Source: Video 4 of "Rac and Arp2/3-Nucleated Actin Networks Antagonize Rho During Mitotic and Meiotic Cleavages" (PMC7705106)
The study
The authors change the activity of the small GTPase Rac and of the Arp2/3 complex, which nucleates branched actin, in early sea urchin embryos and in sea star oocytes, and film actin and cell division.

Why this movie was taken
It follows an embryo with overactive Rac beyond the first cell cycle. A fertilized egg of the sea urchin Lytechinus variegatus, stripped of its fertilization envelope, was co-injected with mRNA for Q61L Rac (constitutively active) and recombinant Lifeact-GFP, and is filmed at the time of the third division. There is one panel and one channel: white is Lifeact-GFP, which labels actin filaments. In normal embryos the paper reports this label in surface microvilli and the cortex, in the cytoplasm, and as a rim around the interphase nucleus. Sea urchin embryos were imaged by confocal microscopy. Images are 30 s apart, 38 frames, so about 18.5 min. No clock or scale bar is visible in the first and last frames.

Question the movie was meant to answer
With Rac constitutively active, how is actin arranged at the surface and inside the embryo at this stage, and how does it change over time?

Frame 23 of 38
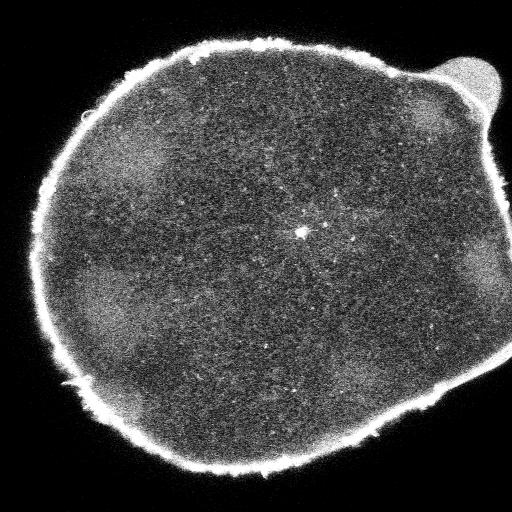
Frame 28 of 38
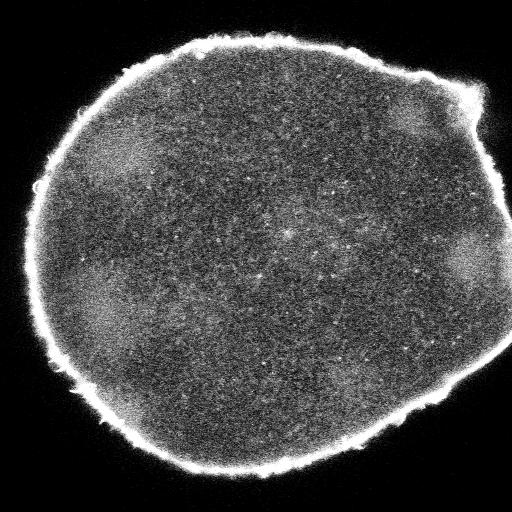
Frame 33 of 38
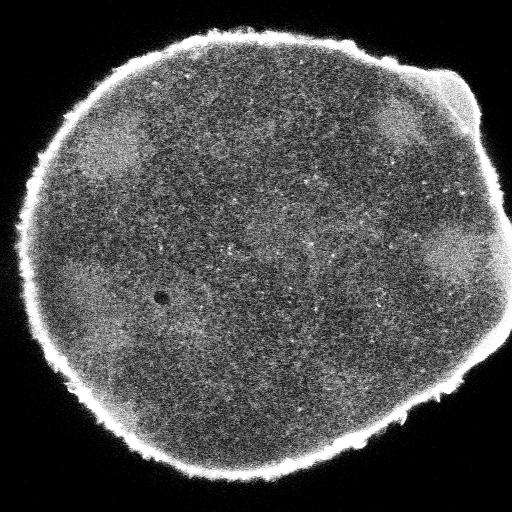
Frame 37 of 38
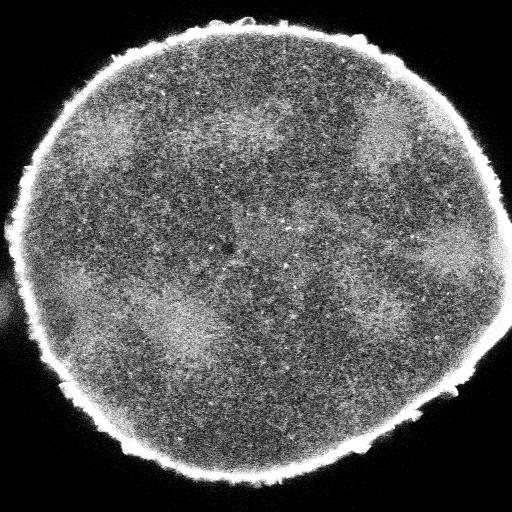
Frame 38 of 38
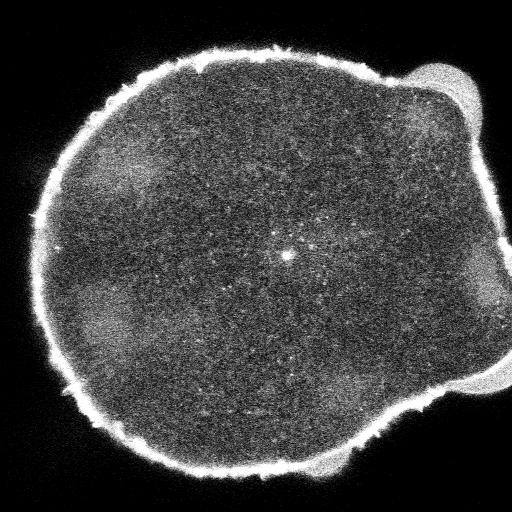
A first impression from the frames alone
Coarse Lifeact clouds appear between the peripheral patches late in the movie, with no furrow beside them. Seen: in the last four reliable frames, coarse clouds brighten in the gaps between or just inward of the patches. Their texture differs from the smooth patches, so they do not look like more of the same bodies. The left cloud forms where a faint haze already extended inward from the left patch. The cytoplasmic rise is therefore regional, not only uniform as the notes suggest. Known: signals between asters normally position the furrow at the cortex. Inference: if the patches are poles or asters, actin may be assembling at spindle midzones or aster-aster overlap zones deep in the shared cytoplasm, perhaps because active Rac lets Arp2/3 work there. Yolk clearing by spindles, or a depth change, could look similar.

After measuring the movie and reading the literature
One late Lifeact cloud looks like spindle region
In one multinucleate sea urchin embryo with overactive Rac, three bright clouds do appear deep in the cytoplasm late in the movie, but one of the three turns as smooth as the presumed spindle regions, a second is heading that way and the third stays granular, so they are not good evidence for new actin built between spindles.

What could not be tested comes first: this movie has one actin channel, one plane and one embryo. Whether the patches or clouds are spindles, and whether Rac causes anything here, is inference.

The embryo has several nuclei in one cytoplasm. Two nuclear rims show at frame 1; the left fades around frames 11-14, leaving smooth patches like the spindle regions of the paper's first-division embryos. Late in the movie three of three reported clouds do brighten, gradually, over frames 31-37, by about 0.3-0.4 of the cytoplasm median, on a general rise, with no furrow beside them. The last frame is out of order and was left out.

Their claimed coarse texture is mixed. The left cloud becomes as smooth as the patches, 0.105 to 0.042, more than brightness or clipping can explain. The top core falls to 0.072, which passes only one of two null tests. The right stays at 0.091, as granular cytoplasm would. Controls give the measure meaning: three of three patches that entered the plane smoothed while they brightened, whereas in the C3 embryo cytoplasmic actin nearly doubled and stayed granular. So the left cloud is probably a spindle pole or aster coming into or growing through the plane; the top may be; the right is better explained by the ordinary mitotic rise in cytoplasmic actin. Slow focus drift is not excluded: vacuoles enter and the outline grows, as it does in the C3 embryo but not in first-division Q61L.

Actin assembly at midzones or aster boundaries is not supported. The upper patches are probably separate mitotic apparatuses, and the top cloud runs along, not across, the line between them. In frog systems F-actin is lost between asters. The missing test is a midzone marker.

The paper cites this movie only for surface protrusions. It reports a cytoplasmic actin rise that starts at the cortex and is reduced by active Rac. Figures 1-3, 6 and S1 show no third division. None of three other movies shows such clouds, but all are first division. What remains is a weak lead: one granular deep cloud here, and a different-looking clump in the one Q61L first-division embryo. An inert dye, tubulin and a z-stack would settle it.

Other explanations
(1) The ordinary mitotic cytoplasmic-actin wave, uneven in this embryo: about 25% overall, the best reading for the right cloud (about 50%). For: the whole cytoplasm brightens about 12 min after the left nuclear rim fades; right cloud granular, as real actin brightening is in the C3 embryo. Against: in the controls and in first-division Q61L actin fills from the cortex and leaves a dark zone around the spindle; here the clouds start deep; left becomes smooth.
(2) Actin made at spindle midzones or aster-aster boundaries, the reader's idea: about 8%. The needed test (tubulin plus midzone marker) cannot be run. For: the top cloud lies between two patches; the right cloud is granular. Against: the upper patches are both present before the nuclear rim fades and so are probably separate mitotic apparatuses, not sister poles (inference); the top cloud runs along, not across, the line between them; left turns spindle-smooth; frog aster boundaries lose F-actin.
(3) Stage focus drift, gain change or splice alone: about 7%. Against: gradual, regional growth; fine-structure correlation 0.52-0.58 over frames 20-36. For: it drops to 0.35 at 36-37, vacuoles enter, and outline radius grows 237.8 to 243.7 px. The C3 embryo swells similarly in mitosis (236 to 244.8 px) but the first-division Q61L embryo does not (203.8-205.5 px), so the growth is ambiguous and slow drift is not excluded.

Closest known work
Nearest opened: PMC7705106 (source): same probe and treatment, smooth spindle regions visible in its movies, and a mitotic cytoplasmic actin rise; it does not mention these clouds. PMC7759381 (opened, passages): frog extract with Lifeact-GFP, F-actin denser inside asters and disassembled along CPC-positive zones between them, opposite to the proposed midzone assembly; no active Rac. PMC13640693 (opened, passages; preprint): F-actin depletion at the midplane in frog extract and medaka, also opposite. PMC11099102 and PMC7349700 (abstracts only, not opened): multinucleate Dictyostelium, Arp2/3 and Formin B at aster regions in anaphase; furrows between asters. Left as new: at most a granular cloud away from the cortex, 1 of 3 clouds in 1 embryo.

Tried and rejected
Raw variance/mean first made all clouds look as granular as background; the left box was at the cloud's edge, and recentring reversed this for the left only. Detector clipping as the cause of smoothing: rejected, 0.2% or less. Brightness alone as the cause: rejected for left, partly for top, not for right. Clump search in Videos 2-3: first version failed on panel borders; second is confounded by nuclei and spindle edges. First tracking of the entering lower-right patch locked on the cortex, redone. Null-window change maps also give regions over 1.12x, mostly at moving patches, so the map alone is not proof.

